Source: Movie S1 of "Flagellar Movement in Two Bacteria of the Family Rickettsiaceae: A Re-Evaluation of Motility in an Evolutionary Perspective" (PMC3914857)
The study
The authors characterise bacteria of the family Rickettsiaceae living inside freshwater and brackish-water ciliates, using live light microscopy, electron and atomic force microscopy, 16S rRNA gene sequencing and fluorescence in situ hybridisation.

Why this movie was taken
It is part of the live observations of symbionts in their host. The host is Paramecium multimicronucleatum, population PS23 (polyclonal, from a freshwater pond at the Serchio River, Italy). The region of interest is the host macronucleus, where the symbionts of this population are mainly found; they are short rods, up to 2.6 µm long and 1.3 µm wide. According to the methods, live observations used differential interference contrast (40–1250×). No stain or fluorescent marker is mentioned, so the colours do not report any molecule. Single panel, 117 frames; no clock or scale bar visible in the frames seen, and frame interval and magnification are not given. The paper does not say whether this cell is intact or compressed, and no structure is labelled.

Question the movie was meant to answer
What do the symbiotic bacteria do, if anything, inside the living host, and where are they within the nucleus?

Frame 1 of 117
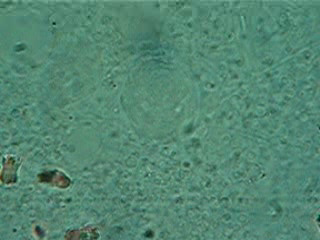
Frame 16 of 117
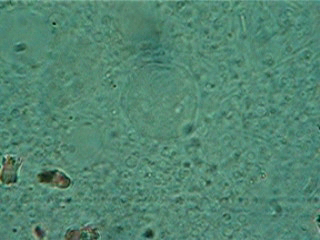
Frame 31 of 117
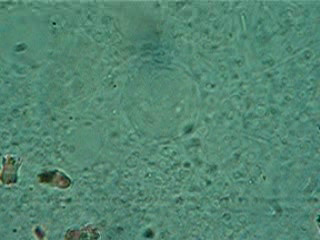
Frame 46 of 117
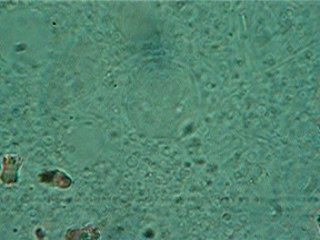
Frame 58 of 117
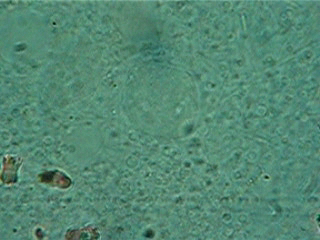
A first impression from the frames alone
Rod-sized bacteria swim both ways around the compartment but stay in one thin wall layer and never cross the core. Seen: short dark rods keep circulating along the inner edge, in both directions, from start to end, while granules, crystals and the core stay put. Opposite courses at once exclude one carrying flow, and sustained courses exclude jostling. Known: motility is unusual for members of the Rickettsiaceae, and the symbionts of this population live mainly in the macronucleus. Inference: a fluid layer exists under or within the nuclear envelope, with the chromatin acting as a barrier. The background names the nucleus but does not predict swimming or confinement to the wall.

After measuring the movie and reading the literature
Symbiont bacteria circle the rim of host nucleus
In one filmed Paramecium nucleus, symbiotic bacteria swim in both directions along the inner edge, but the authors already described this edge-circling, and two other movies show the bacteria moving through the nuclear interior.

What cannot be settled comes first. Movie S1 has no DNA stain, focal stack, scale or clock, so the proposed cause, a fluid rim walled off by chromatin, is untested. Nor is it shown that bacteria pass one another unhindered: of 22 crossings of opposite courses, both bodies could be followed before and after in none.

What is seen, in one compartment of one Paramecium multimicronucleatum PS23 cell, is sound. The field is stable and no frame is repeated. Motion forms a closed ring on the outline, about 5.5 px wide, with the core near the noise floor. Plotted as angle against time, it resolves into separate straight streaks of both slopes. Speeds are similar both ways, about 8.5 degrees or 5.8 px per frame, in the same layer to within half a pixel. Shuffling frames removes the two velocity peaks, and annuli inside and outside are stationary. A flow, a boundary ripple or jostling cannot do this; the bodies swim. Clockwise motion dominates by 1.77 (1.33-2.21), but with few bacteria in one cell this is description only.

No comparable track crosses the core. Planted rods of amplitude 12 were found in 30 of 30 trials, but amplitude 8 in 17 and amplitude 5 in 2. Most strong wall streaks reach 12, though that estimate is noise-inflated. Faint or out-of-focus crossings remain possible, and slight activity lies inside the ring.

Rim confinement does not repeat: 0 of 2 other movies. In S2, same population but a cell being crushed, tracks sweep across the interior; in S3 motion occupies interior patches, several on paler gaps. The likeliest account is that these flagellated bacteria swim where chromatin is thin, here the edge (inference). Electron microscopy shows flagellated rods among nuclear bodies, and FISH in one PS23 cell is densest at the rim. Wall-following, known for E. coli in round wells, may contribute.

This is not new. The source paper says that the symbionts swim 'on the edge of the nucleoplasm, displaying a quite fast circular movement (Movie S1)' or in chromatin-poor channels. Later papers confirm motility in the nucleus. All figures were viewed; none plots tracks. Only the two-way detail, in one nucleus, is left over. A DNA dye with timed focal stacks would test the barrier.

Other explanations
1. Wall-following of confined swimmers with no chromatin barrier: about 10% as whole cause, and it may contribute. For: E. coli in round wells keep to the wall (99% of activity at the edge at 7 µm, 77% at 25 µm). Against: some in-focus crossings would be expected in a compartment 14 rod-lengths wide; none detected.
2. Rods between the two envelope membranes: about 5%. For: thin layer on the outline. Against: Fig. 1A shows rods among nuclear bodies; interior motion in S2 and S3. Not resolvable in S1.
3. The compartment is a vacuole or other body: about 5%. Unlabelled and round; two other smooth round bodies have no ring; contradicted by the caption.
4. Boundary ripple: under 2%; discrete streaks of both slopes.
5. Carrying flow: under 2%; two-way motion, outside annulus stationary.
6. Frame artefact: under 1%.

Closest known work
Nearest: PMC3914857 (opened at passages, all figures viewed): same movie, same circular swimming at the nucleoplasm edge. Left as new: only the two directions at similar speed and a clockwise majority, in one nucleus.
PMC7721670 (opened at passages): same symbiont, other strains, incessant motility in the macronucleus, 'not shown'; no rim circulation in passages read. It cites Vishnyakov and Rodionova 1999 on motile intranuclear symbionts, which I could not open.
PMC7183750 (opened at passages): same symbiont, strain US_Bl 16I1, short moves through chromatin bodies; not rim-confined.
PMC11753501 (opened at passages): E. coli circling walls of round microcavities, almost always clockwise; artificial wells.
PMC3837311 (search abstract only): Lyticum, flagellated but not moving.

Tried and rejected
Passing without stopping: stated in my first draft, tested in a check, 0 of 22 crossings confirmed, withdrawn. Weak slant-stack event counts: shuffled frames give as many. Long greedy tracks as whole laps: identity swaps and duplicates. Separate lane for each direction: peaks differ by 0.4 px. Boundary wave and carrying flow: rejected. Speed in µm/s: no scale or frame interval. S3 has 114 unique frames of 558; only those were used for the motion map in a check, while a check used all stored frames.

